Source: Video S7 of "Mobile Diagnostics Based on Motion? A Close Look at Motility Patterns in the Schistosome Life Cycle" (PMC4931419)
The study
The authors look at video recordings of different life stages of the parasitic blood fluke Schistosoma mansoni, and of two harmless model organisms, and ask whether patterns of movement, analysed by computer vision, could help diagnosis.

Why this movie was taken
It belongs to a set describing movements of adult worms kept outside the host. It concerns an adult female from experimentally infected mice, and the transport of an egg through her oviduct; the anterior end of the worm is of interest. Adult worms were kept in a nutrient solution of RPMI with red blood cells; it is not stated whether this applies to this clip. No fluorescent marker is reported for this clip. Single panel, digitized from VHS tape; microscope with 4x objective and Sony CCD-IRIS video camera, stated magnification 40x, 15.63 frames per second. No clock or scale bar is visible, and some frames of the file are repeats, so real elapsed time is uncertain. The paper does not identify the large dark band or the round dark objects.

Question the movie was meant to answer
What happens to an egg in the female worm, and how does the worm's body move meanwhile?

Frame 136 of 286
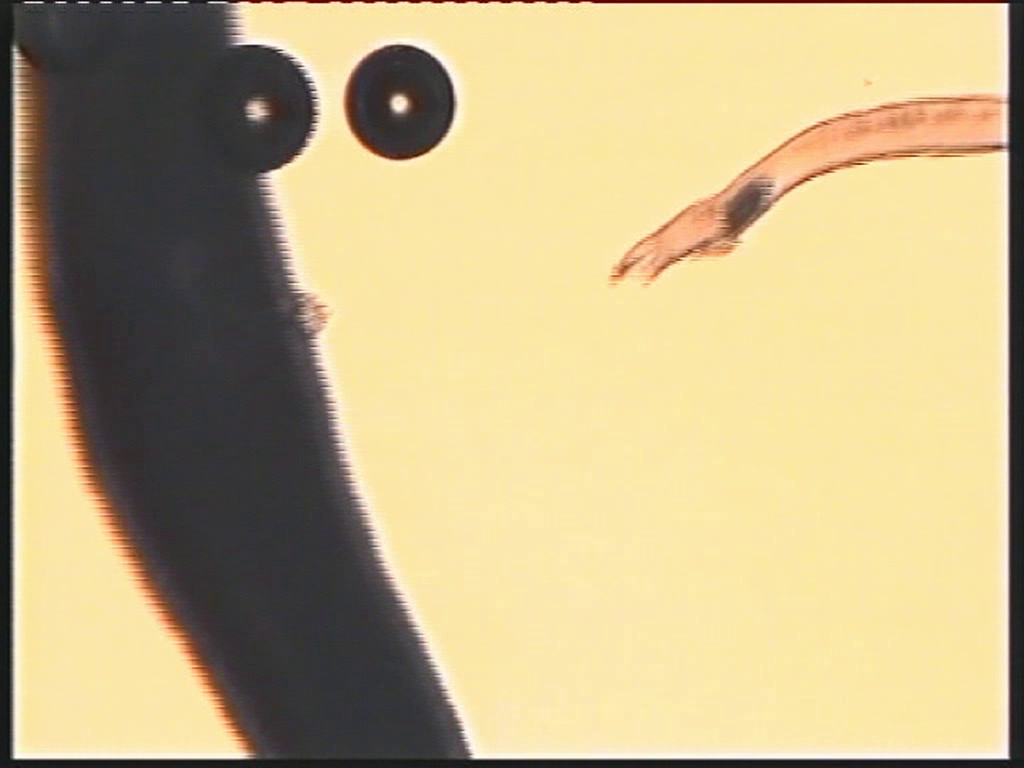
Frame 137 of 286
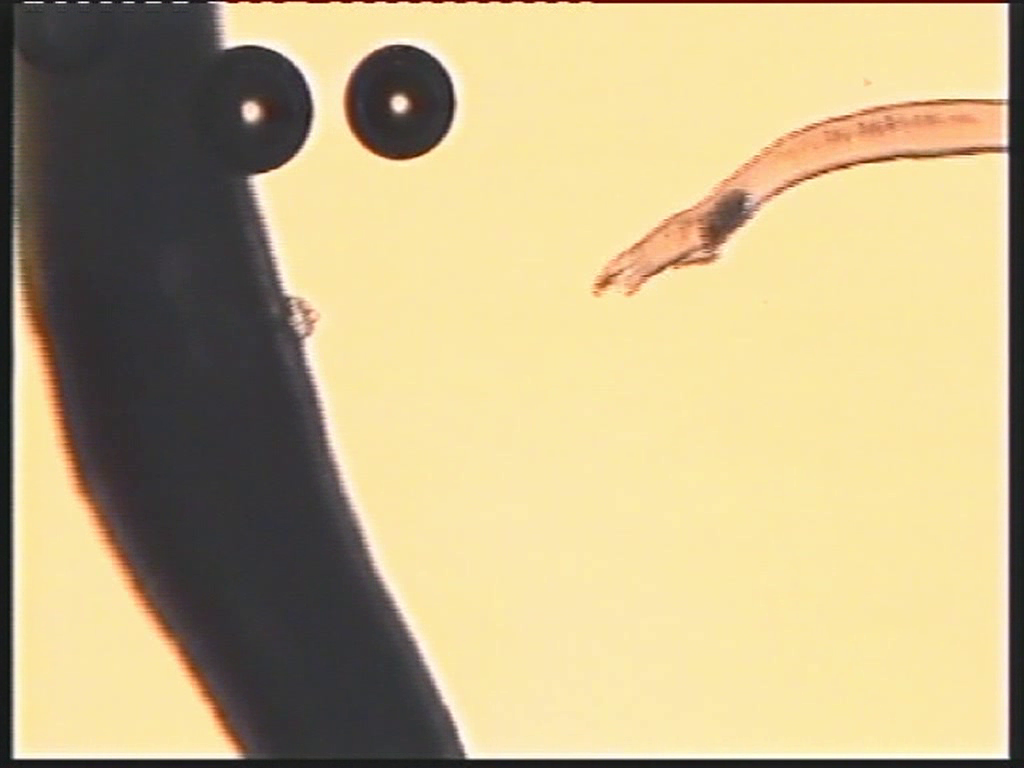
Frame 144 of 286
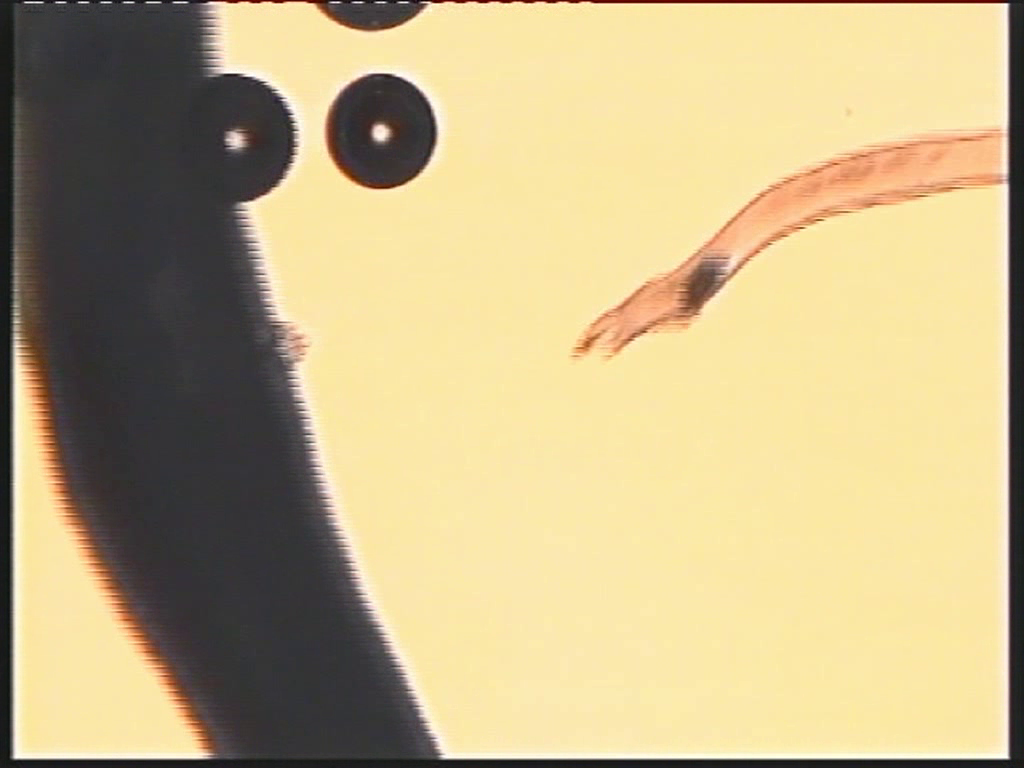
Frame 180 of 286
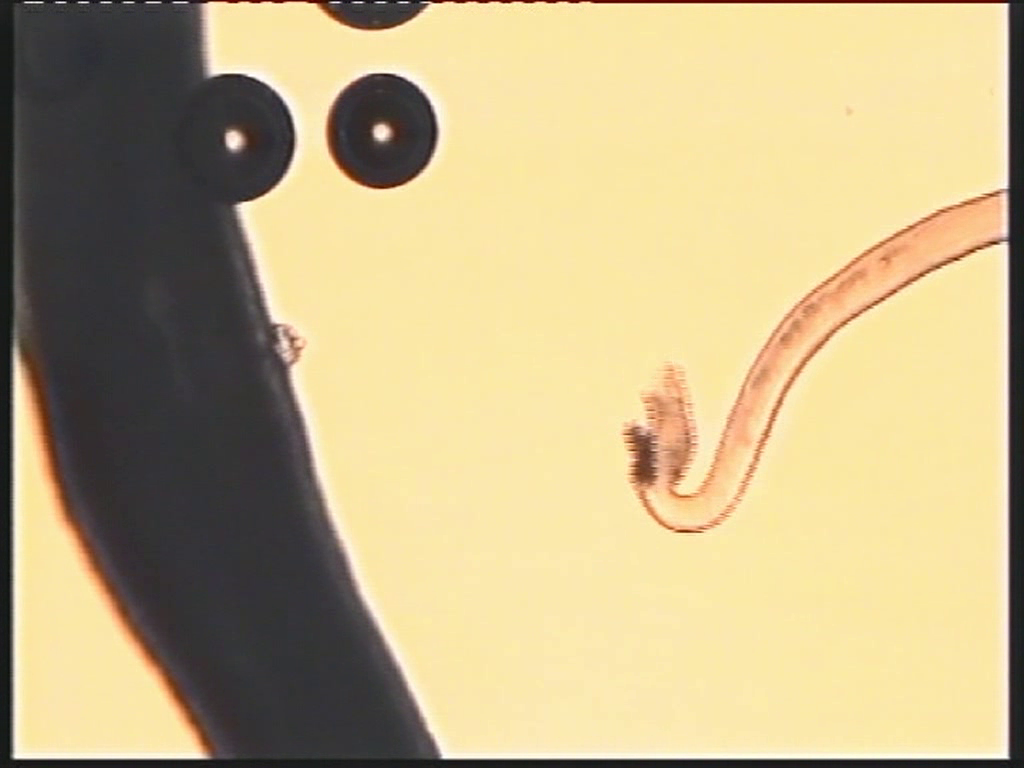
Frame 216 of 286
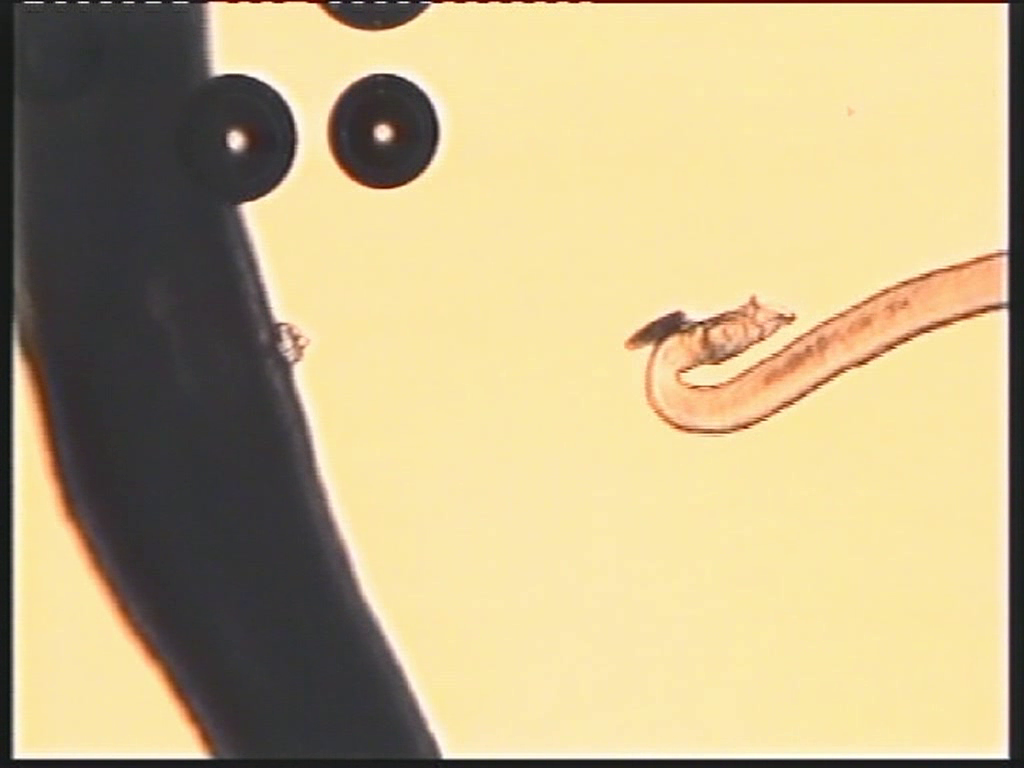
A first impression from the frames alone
A dorsal hook with strong forebody shortening accompanies expulsion and places the pore on the stretched side. Seen: the forebody reverses from a ventral dip, curls dorsally until the oral end points back along the body, and becomes stubby and wrinkled. The egg's tip appears on the outer side of this bend, with bubbles and band nearly still. Inference: bending away from the pore could stretch the ventral wall and help open the pore, while shortening raises internal pressure, so the posture may be part of a laying programme rather than general wriggling. If stereotyped, this posture would be a motion signature of laying, which is relevant to the study's aim. One event cannot exclude coincidence.

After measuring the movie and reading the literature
Fluke's head bends backward as egg emerges
In the one egg release filmed, a female blood fluke swung her front end from a slight forward bend into a tight backward hook just before the egg appeared on the outer side of the bend, which is the movement the authors themselves described as the "dorsal nick" of egg ejection.

Only one laying by one worm is available, so whether the posture is stereotyped, or helps, could not be tested: repeat layings, egg-free control periods and muscle relaxation are all missing.

A female Schistosoma mansoni carries an egg forward and releases it. The first reader saw a dorsal hook with strong forebody shortening, and suggested wall stretch, raised pressure and a laying programme.

The hook is real. The ventral sucker flap identifies the ventral side. In 7 measured frames from 66 to 148 the forebody is straight or up to 26 degrees ventral. It passes zero at 156, is 62 degrees dorsal at 168, 103 at 174 and about 180 from 192. Bubbles stay fixed, so this is not stage movement. The egg has waited near the pore since about 125-138 and first projects at 172-174. Bending precedes emergence by roughly 0.8 s if the stated frame rate applies to unrepeated frames. The egg leaves on the outer, ventral side. The bend apex is 15-20 px behind the pore at 163-174 and 55-85 px behind from 211.

Several results go against the fuller reading. Oral tip to sucker shortens only 10-15% at first emergence; the 45% dip at 186-197 follows, with the head folded, and reverses. The head hardly widens. The trunk behind the pore looks longer and thinner, not shorter, from 148 to 172 (tentative). At 156 the sharpest bend is near the mouth. The hook remains after the egg is free, so it is not a flick tied to release. Pore opening and wall strain cannot be seen.

Neither of 2 other movies opened shows laying. A non-laying female in Video S6 shows no dorsal hook in 22 close-up frames, several of them cropped or blurred. That is one animal in a different setting.

The source paper reports the core finding. This movie's caption describes "a conspicuous dorsal nick of the anterior end of the worm as the egg is ejected", the Discussion offers dorsoflexion as a clue to deposition, and Table 1 lists "Transport/Dorsoflexion/Expulsion". A 2018 review, PMC6306409, describes dorsiflexion thrusting eggs into endothelium, citing Linder 2017, which I did not open. What is left as new is the order and place of the bend in one event.

I judge coupling to laying likely (70%), stretch as an aid possible (20%), and shortening-driven pressure unlikely (8%). This is an ordinary confirmation of what the authors showed, with a correction on shortening.

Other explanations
Probabilities overlap; they are not a partition.
1) Coincidental turn of a moving worm (about 25%). For: 1 event, hook outlasts release, worm moves throughout. Against: timing with egg at the pore; the authors' general statement.
2) Dorsal bending stretches the ventral wall and opens the pore (about 20%). For: pore on outer side, apex near pore at 163-174. Against: nothing in the pixels resolves pore opening or wall strain; untested.
3) Forebody shortening raises pressure (about 8%). For: transient chord minimum at 186-197 while the egg is part out. Against: only 10-15% at first emergence, little head widening, trunk behind not shorter and apparently longer and thinner. Local uterine muscle is an alternative (inference).
4) The rigid egg in the narrow neck forces the bend (about 8%). Against: the hook deepens and persists after the egg leaves.
5) The posture thrusts the egg against a vessel wall, as PMC6306409 states citing Linder 2017 (about 30%). For: review statement. Against: no wall here; untested.

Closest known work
Nearest: PMC4931419 (source, opened in excerpts): same event, same link of dorsoflexion to ejection. Left as new: only the time order and the position of the bend relative to the pore, from 1 event.
PMC6306409 (opened, passages): "strong muscular contractions at their genital pore (dorsiflexion)" thrust eggs into endothelium, citing Linder 2017, Ann Clin Pathol 5:1110 (not opened; not found by searching). Same movement and a laying function; mechanism is thrust, not wall stretch or pressure.
PMC7117656 (opened, passages): laying sites; no posture in the passages read.
PMC6505934 and PMC10918852, both opened in passages: in vitro egg production; no posture in the passages read.
PMC3894222 and PMC3542114 (not opened; listings): neuromuscular control.

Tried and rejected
Automatic tip/egg tracking failed once the head folded, so landmarks were placed by hand by one observer. First midline run failed on a disconnected mask. Trunk width at 60-120 px was too mask dependent. The fall in tip-to-egg distance, 390 to about 160 px over 60-138, is not used as shortening because the egg itself travels. Video S6 was compared by eye only.

